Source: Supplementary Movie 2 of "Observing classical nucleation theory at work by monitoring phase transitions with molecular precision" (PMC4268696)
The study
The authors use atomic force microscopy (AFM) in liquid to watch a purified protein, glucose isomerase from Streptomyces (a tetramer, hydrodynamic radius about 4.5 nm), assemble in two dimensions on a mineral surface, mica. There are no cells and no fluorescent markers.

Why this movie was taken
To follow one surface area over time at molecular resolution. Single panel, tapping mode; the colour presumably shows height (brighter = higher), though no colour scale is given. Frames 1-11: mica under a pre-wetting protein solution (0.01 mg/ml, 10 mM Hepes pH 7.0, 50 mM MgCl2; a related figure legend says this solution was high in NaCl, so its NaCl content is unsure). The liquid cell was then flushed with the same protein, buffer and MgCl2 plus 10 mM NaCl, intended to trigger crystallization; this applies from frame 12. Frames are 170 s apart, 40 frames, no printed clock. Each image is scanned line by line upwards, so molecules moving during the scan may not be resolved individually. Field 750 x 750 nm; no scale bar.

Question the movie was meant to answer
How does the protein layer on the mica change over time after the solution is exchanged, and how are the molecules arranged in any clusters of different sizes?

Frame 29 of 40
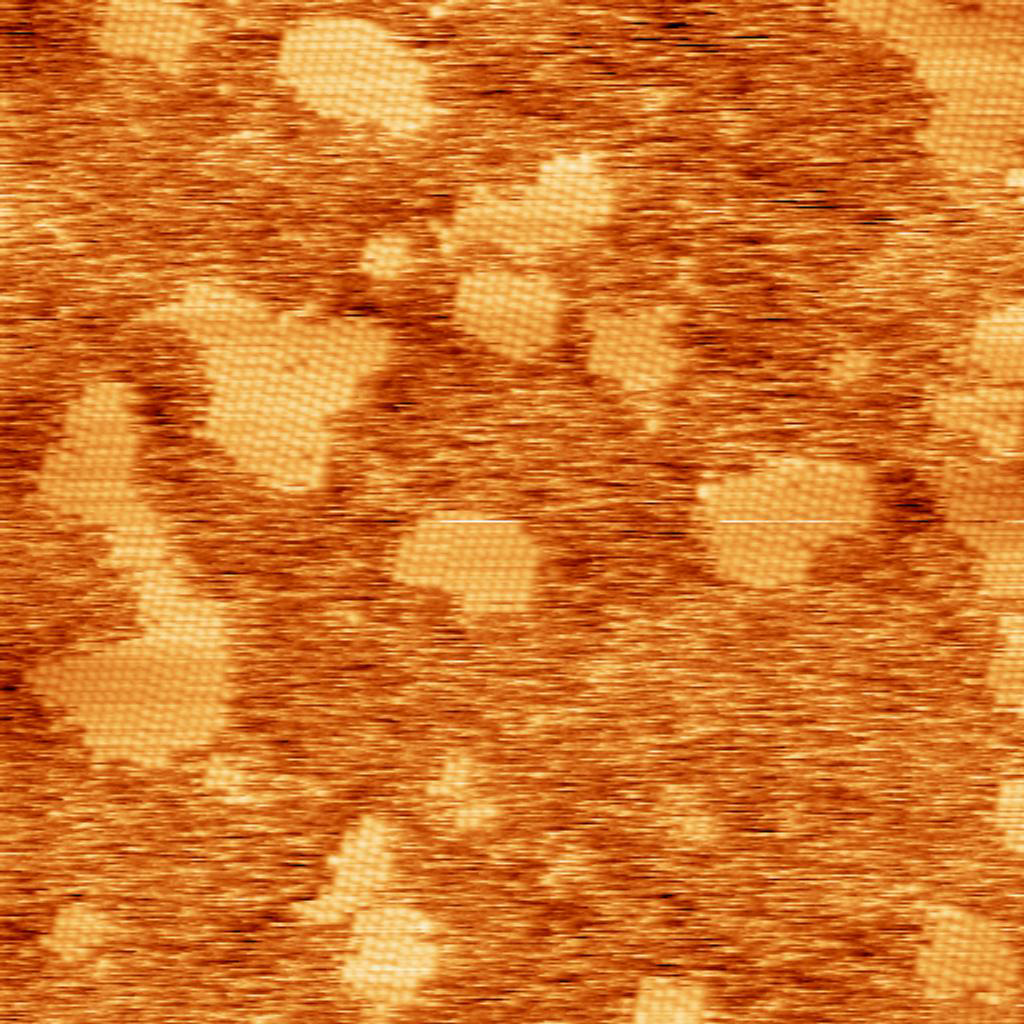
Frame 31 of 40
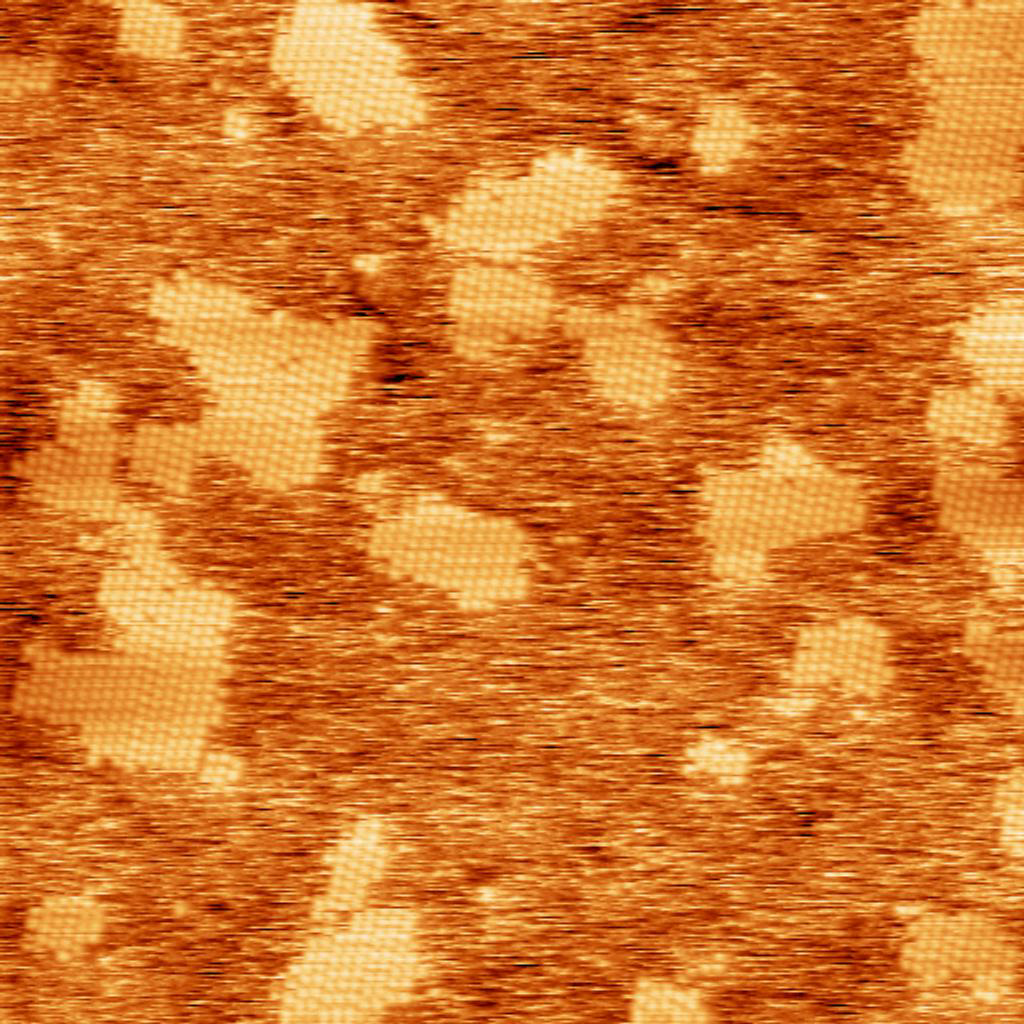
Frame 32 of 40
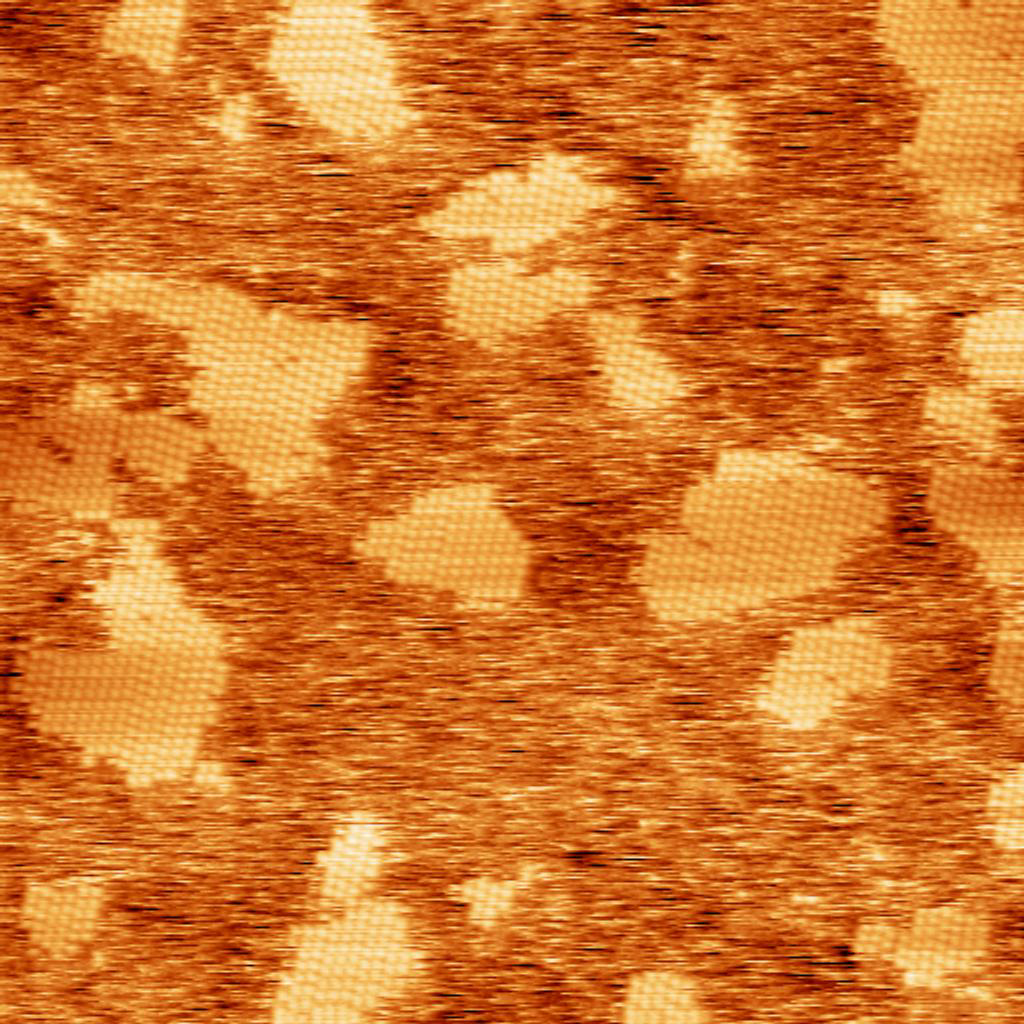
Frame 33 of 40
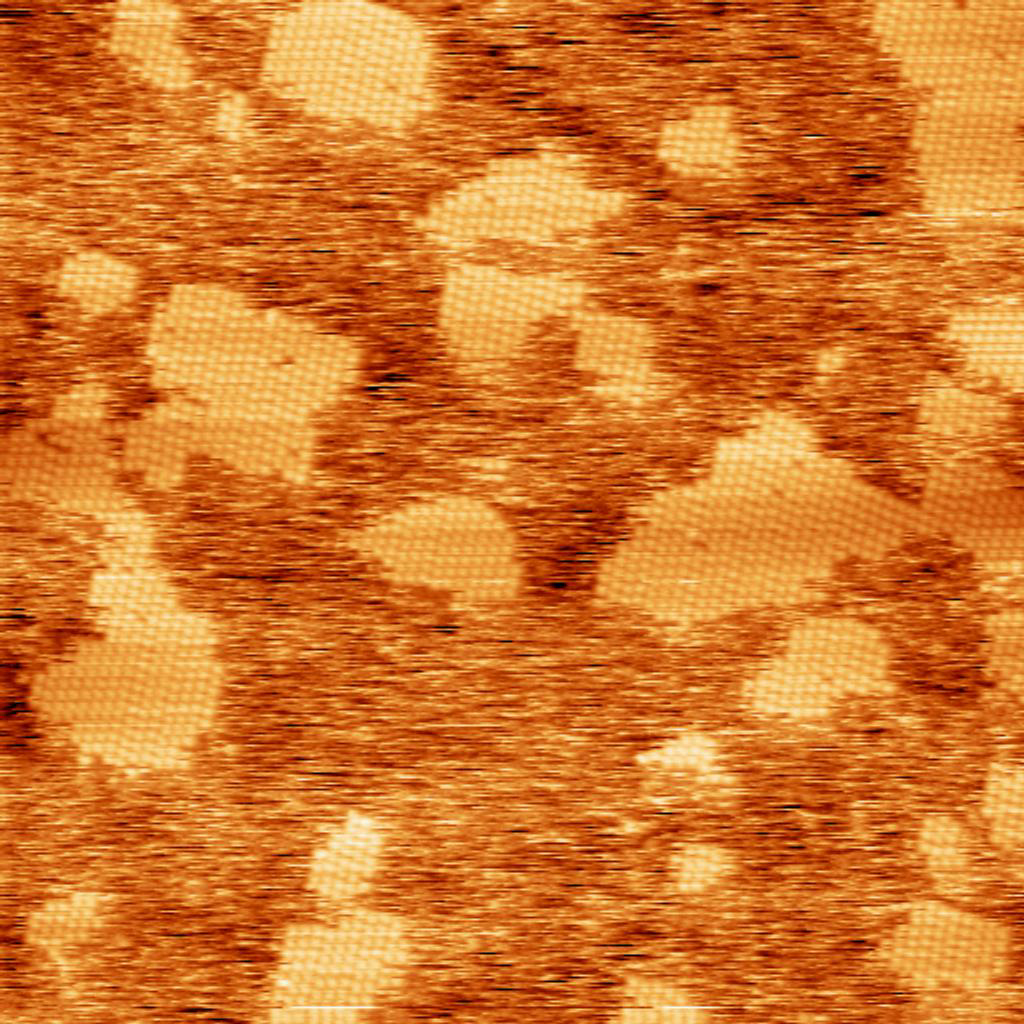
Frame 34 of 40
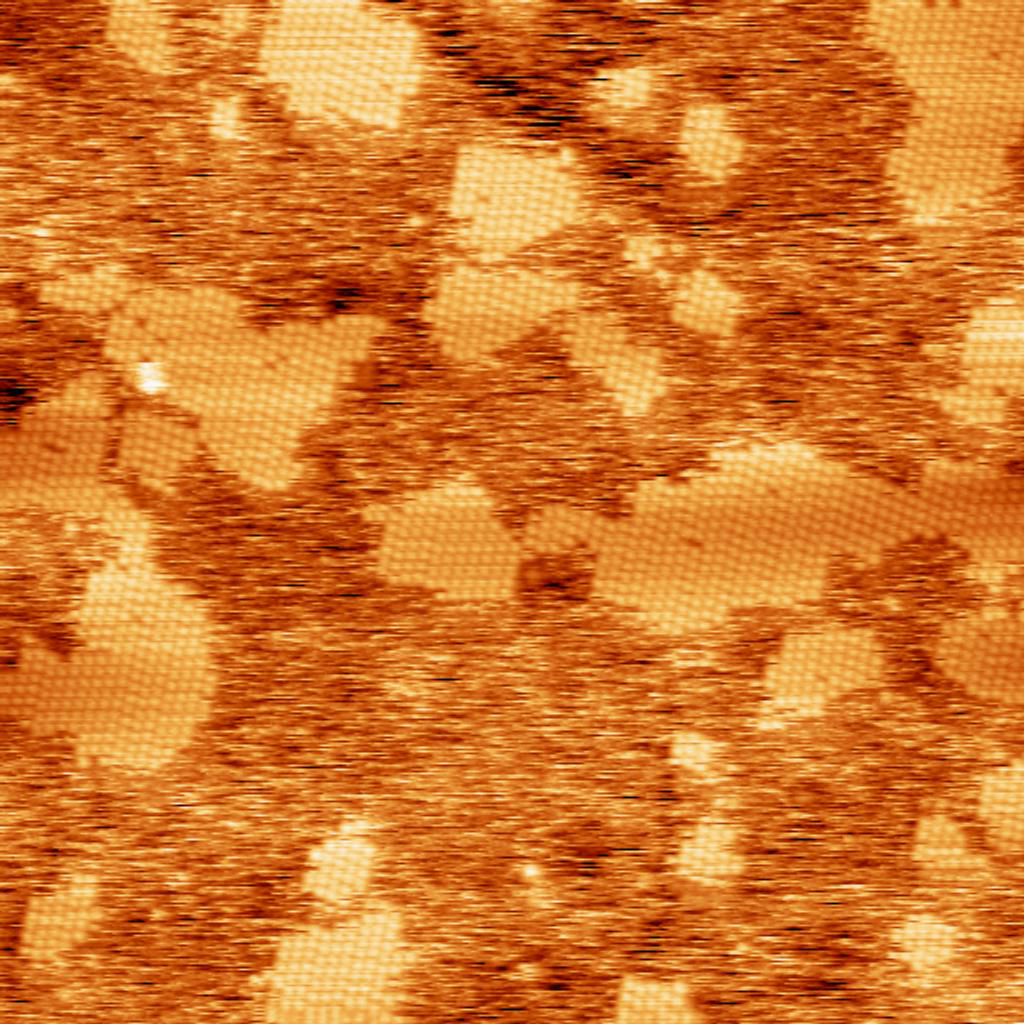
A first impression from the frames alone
A patch of bright, grainy material without resolved rows recurs at one site between ordered crystals. Frames: bright, uneven material is seen here in frames 28, 31-35, 37-38 and 40, within a few tens of nm of one spot, while lattice on both sides shows clear rows. It is brighter than the open mobile background but never becomes a clear lattice over about 34 minutes. Background and notes treat every persistent cluster as ordered, so this is the best candidate in the movie for longer-lived non-crystalline protein. Inference: tetramers may be trapped in a bay where the bounding lattices cannot both be matched, or held at a mica defect. It need not be a precursor; it may be a frustrated dead end.

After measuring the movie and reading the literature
Restless protein in a gap between crystals
A slightly raised, grainy spot in a gap between flat protein crystals is real, but it looks like molecules coming and going at a crystal edge, as at other edges in the film, rather than a lasting disordered clump.

Glucose isomerase on mica forms flat crystals amid molecules too mobile for this AFM to resolve. The first reader saw bright grainy material in a bay beside a thin crystalline bridge, frames 28-40, and proposed long-lived non-crystalline protein.

What cannot be settled comes first. With uncalibrated colour and 170 s per frame, neither the identity of each spot nor the mechanism can be tested, and this is one site in one movie.

Something is there. After alignment and a line fit to mobile pixels, the site exceeds the mobile layer right of the bridge in 13 of 13 frames, by only 4 grey levels in frame 36. Its mean is 0.41 of crystal excess. Lattice-template scores are mostly in the mobile range, with frame 38 near crystal.

It is not a place that never orders: the same test scores 0.82 in frame 21, when a crystallite lay there; the bridge grew beside it from frame 25. Nor is it one constant patch. Molecule-sized spots shift between frames, 33-35 are streaky, and 29, 30 and 36 show little. Frame-to-frame similarity is 0.45, against 0.40 +/- 0.13 at 80 edge windows and 0.27 in open mica, though crystal windows scatter too. Against matched edge pixels, it exceeds percentile 0.95 in 0 of 13 frames; ten other local maxima are as bright on average.

Are the spots off-lattice? In the seven frames with a validated fit, 13 of 15 lie closer to continued lattice positions than the chance median, like bridge molecules (median quantiles 0.21 and 0.24). In poorly fitted frames only 3 of 9 do, so 16 of 24 overall. This leans towards molecules attaching at lattice positions but is not conclusive.

Measurements against this reading: the site ranks in the top 1% when averaged, though it was selected for brightness, and one spot in frame 37 is brighter than nearby crystal. A defect or contaminant (about 12%) or lattice frustration (about 10%) therefore remains possible.

Movie 1, the only other movie, shows similar unresolved pockets over 16 frames. The source paper reports molecules accumulating at grain boundaries in a calcium sample, single exchange events at a step edge, lattice-free clusters in another condition, and resolution limited by mobility. All five main figures were viewed; none discusses this bay.

Best account, about 70%: tetramers attaching to and leaving a concave edge. The bay's history is undescribed, but the behaviour is in the source paper, so interest is low.

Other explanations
1. Frustration between two lattices that cannot both be matched (about 10%). For: lattices on two sides, no lasting rows; 2 of 15 spots in usable frames, and 6 of 9 in poorly fitted frames, are off the lower-left lattice. Against: crystallite at the spot in 21-22 and bridge beside it from 25. The mismatch with the far-left lattice was not measured.
2. Mica defect, foreign or unfolded material (about 12%). For: spots recur within about two lattice spacings, frame 37 spot exceeds crystal; Supplementary Figure 6 reports lattice-free clusters ascribed to Mg or unfolded protein. Against: weak or absent in 29, 30 and 36; a crystallite grew over the place; that figure is another condition. Bare mica was not imaged.
3. Flattening or contrast artefact as the whole cause (about 3%). For: crystal-rich lines are darkened and contrast rescales. Against: the excess survives the mobile-only fit in 13 of 13 frames.
4. Tip disturbance (about 3%). For: Supplementary Figure 9 shows a strong drive perturbing the mobile layer. Against: neighbouring lattices stay intact; not testable here.
5. A persistent dense amorphous phase (about 2%). Against: no constant outline, 0.4 of crystal excess, edge-like persistence.

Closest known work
PMC4268696 (opened; source and nearest): same protein and movie. Same: boundary accumulation, edge exchange, unresolved gaps. Left as new: only the history of this one bay, which is a detail.
PMC8851477 (opened in passages): glucose isomerase in 3D; nanocrystals instead of a disordered precursor, with the order of earlier species left open. Different: nothing on gaps between 2D lattices.
PMC10848954 (abstract only): fluctuating clusters in aluminium hydroxide films on mica; different material.
PMC6704365 (abstract only): AFM of SbpA 2D crystal growth; different protein and surface.
Five searches found no paper on protein held in bays between 2D lattices; a limited negative.

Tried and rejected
A constant offset per line left a slope artefact; replaced by a slope fit. The crystal mask overlaps the site in frames 30-31, so those matched ranks are weak, and matched pixels may include crystal edge, which biases against the site. Pattern similarity separates classes poorly because one crystal window gave only 0.36. Before the bridge (frames 12-20) the site was not consistently bright: percentile 0.18-0.92 of near-edge mobile pixels. A far-from-crystal bright place (x45, y241) was checked as a second patch and is also intermittent. The first registry script failed; the rewrite kept 7 of 13 frames by a fit-quality rule written before the output was seen.

